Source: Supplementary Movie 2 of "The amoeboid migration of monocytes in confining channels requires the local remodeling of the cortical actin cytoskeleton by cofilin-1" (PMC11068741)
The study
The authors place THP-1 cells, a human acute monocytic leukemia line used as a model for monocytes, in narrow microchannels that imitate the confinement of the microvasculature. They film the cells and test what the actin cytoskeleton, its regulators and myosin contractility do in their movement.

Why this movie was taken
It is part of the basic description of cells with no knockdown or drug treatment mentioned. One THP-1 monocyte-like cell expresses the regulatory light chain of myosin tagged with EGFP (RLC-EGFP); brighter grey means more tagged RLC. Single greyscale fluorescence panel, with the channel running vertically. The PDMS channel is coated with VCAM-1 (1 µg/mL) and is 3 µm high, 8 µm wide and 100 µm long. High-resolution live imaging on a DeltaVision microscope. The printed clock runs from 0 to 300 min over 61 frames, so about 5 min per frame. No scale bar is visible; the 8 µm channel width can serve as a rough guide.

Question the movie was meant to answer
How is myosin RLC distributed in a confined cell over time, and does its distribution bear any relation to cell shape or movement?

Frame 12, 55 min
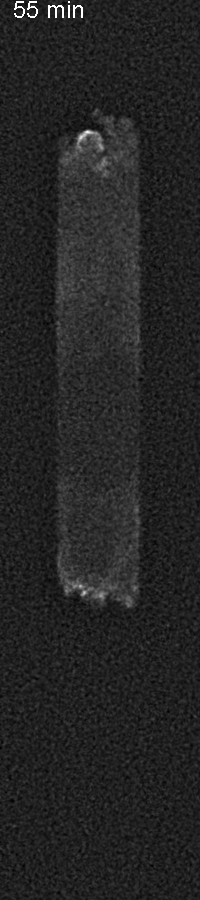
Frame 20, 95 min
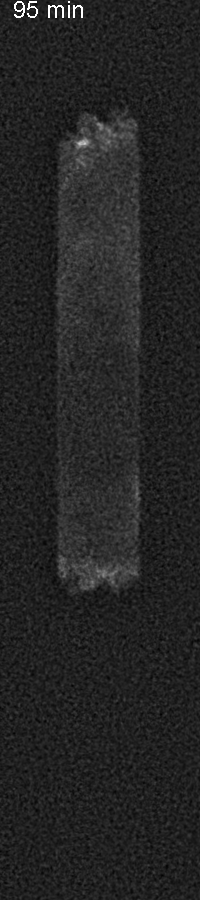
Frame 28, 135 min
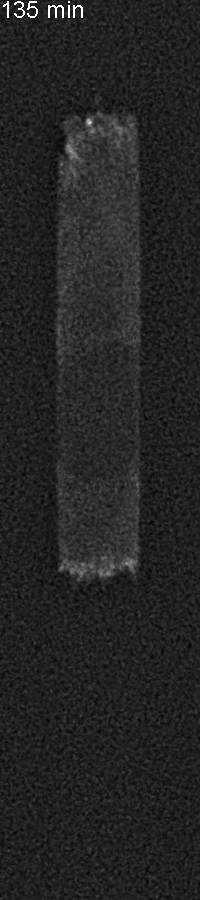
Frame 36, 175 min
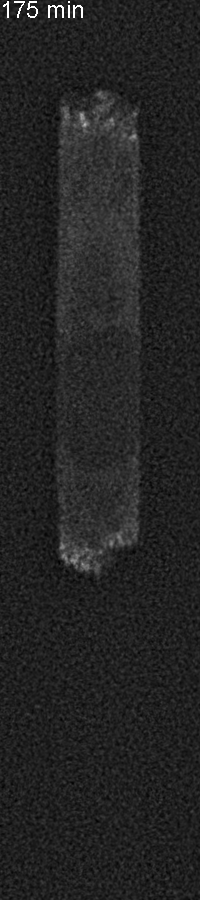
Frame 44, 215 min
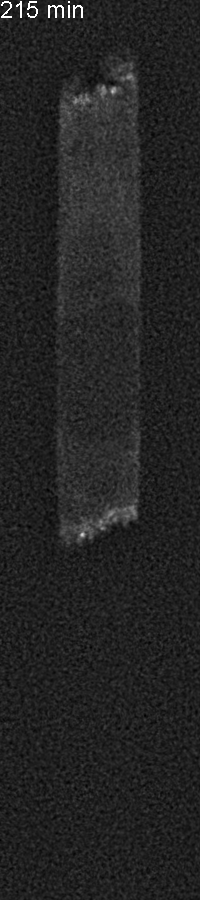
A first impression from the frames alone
Migration nearly stops after the first hour while edge remodelling and the rear myosin bias persist. Seen in frames: the cell gains roughly 12 to 14 µm by 55 min but only about 6 to 7 µm over the next 245 min, with both ends still changing shape and the rear still usually brighter. Inference: edge activity and rear enrichment are not enough for net transport here, so grip, pressure coupling or resistance may have changed. Position could also matter: the field is about 87 µm long by the width scale and the channel is 100 µm, so the front finishes fairly near one end of the visible region and perhaps near the channel outlet. Light damage is another possibility.

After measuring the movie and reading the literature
One squeezed monocyte slowed; myosin pattern looked similar
In one film of one leukemia-line monocyte in a narrow channel, net advance was about 14 µm in the first hour and only about 7 µm in the next four, while its ends kept blebbing and no change in a weak rear myosin bias was detected; why it slowed is untested, and microscope drift was not ruled out.

What was not tested comes first. This is one cell and one slowdown (1 of 1). None of the four other cells in the paper's five other movies repeats it inside the straight channel, and no second myosin movie exists. No fixed mark along the channel is available in Movie 2; my substitute, matching wall roughness, gave mixed answers, some fitting features that travel with the cell. Movie 1's outlet is steady to 0.11 µm SD, but in another recording and only from 110 min on. Drift therefore remains possible, at about 0.2.

In image coordinates the slowdown is clear. Front, rear and centroid moved at about 14-16 µm/h for 55 min and 1.8-1.9 µm/h afterwards, with a breakpoint at 50 min and little change in length. Step-by-step speed fell only 2.5-fold, because late motion is largely back-and-forth jumps of the whole cell. I no longer count the step near 190-200 min as a burst, since it is largely one rigid jump.

Blebbing continues. The rear myosin bias is weak: 1.23 early and 1.15 late in a narrow band, not significantly different, and absent in a wider band. It does not track speed. The fair claim is that no change was detected, not that a strong bias persisted.

I favour a spontaneous lapse of the run, at about 0.4. Bleaching was small at the break, and two of four other cells speed up with time. An obstacle, position, light and loading flow all remain open. Movie 1 approaches its outlet with only mild slowing, and the authors report a brightfield check for debris. Grip, friction and pressure were not measured.

The paper shows rear-enriched RLC and per-cell speeds, but not speed over time for this cell. Two points limit this example. Fig 1E looks like frame 18, from the slow phase (by eye). And net travel of 0.45-0.47 body lengths in 5 h lies just under the paper's own motile line. Neither overturns the population comparison in Fig 1H.

Intermittent confined migration is known. The nearest paper, on dendritic cells in channels, ties slow phases to front myosin (PMC4491822); run/rest states on lanes are established (PMC4886529). What is left is one cell without a detected front shift, at 5-min sampling. Interest is low.

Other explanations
1. Stage or chip drift contributing to the early run and later jumps (about 0.2, raised after this check). FOR: front and rear move together; late steps are rigid; several wall-roughness pairs match best near the cell's own shift, not zero (frames 7-9 to 12-16, right edge r 0.55 vs 0.09 at zero; both edges 0.52-0.56 vs 0.35-0.39 for the next pair; late left edge 0.66 vs -0.28). These edge features may belong to the cell, so this is not proof. AGAINST: the first pair favours zero shift (0.73 vs 0.23 left, 0.42 vs 0.21 right); pooled early pairs are undecided (0.27 at zero, 0.22 at cell shift, best 0.31 at -10 px); lateral edges stay within 1.7 px; Movie 1's fixed outlet stays within SD 1.1 px, trend 0.05 px/frame over 155 min, but that is another recording and begins at 110 min, so it does not test a first-hour drift.
2. Obstacle, local resistance or channel position (about 0.2). AGAINST: Methods state brightfield was used to exclude debris (not shown for this cell); faint channel signal lies ahead of the cell (33.01 inside vs 32.42 outside); in Movie 1 (1 of 1 outlet approach) the front runs 13.6, 16.1, then 9.6 µm/h towards the flare, a mild slowing at the end, far less than here. FOR: no transmitted light; outlet distance unknown.
3. Phototoxicity (about 0.1). AGAINST: abrupt onset, continued blebbing, 2 of 4 other cells speed up. Different markers; exposure not found in the text read; not excluded.
4. Loading flow or recovery after pumping (about 0.1). Cells are pumped in; delay before imaging not found.
5. Myosin shift to the front, as in dendritic cells: no significant fall in R/F and no correlation with speed, but power is low at 5-min sampling.

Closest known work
Nearest: PMC4491822 (opened at passages). Immature dendritic cells in microchannels alternate fast and slow phases; slow phases coincide with myosin IIA at the FRONT. Same: leukocyte in a channel, tagged myosin, speed changes. Left as new: only that 1 of 1 THP-1 cell slowed for hours without a detected loss of its weak rear bias.
PMC4886529 (opened at passages): run and rest states lasting hours on 1D ring lanes (MDA-MB-436); adherent cells, no myosin readout.
PMC5647329 (opened at passages): lung T cells switch between straight and confined motion; ROCK needed for speed; in tissue.
PMC6474329 (word search only, no match for pausing terms): myosin II in confined mature DCs.
PMC4262208, PMC4328143 (abstracts only): constant-speed amoeboid motion in channels; stochastic switch to fast amoeboid motility.

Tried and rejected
Wall-roughness registration against stage drift in Movie 2: mixed, some pairs against my reading. First flare-shift estimate in Movie 1 was threshold-driven and hit its ±12 px limits; redone with normalised edges. Interior correlation tracking is noisy and sums to 10.4 + 6.5 µm against 14.4 + 6.6 for the centroid; nucleus-edge tracking gave 12.1 + 5.5 µm. Rear bowing: 9.5±6.9 px early, 6.0±9.5 late, p=0.25; front bowing 3.9 to 12.5 px, p=0.03 uncorrected, bleb-dominated; so a change in front shape at the slowdown is possible. The 190-200 min burst was dropped as support. Outlet distance from channel glow: cannot locate it. Movie 1 lengths after its front leaves the field are invalid; only its rear was used.

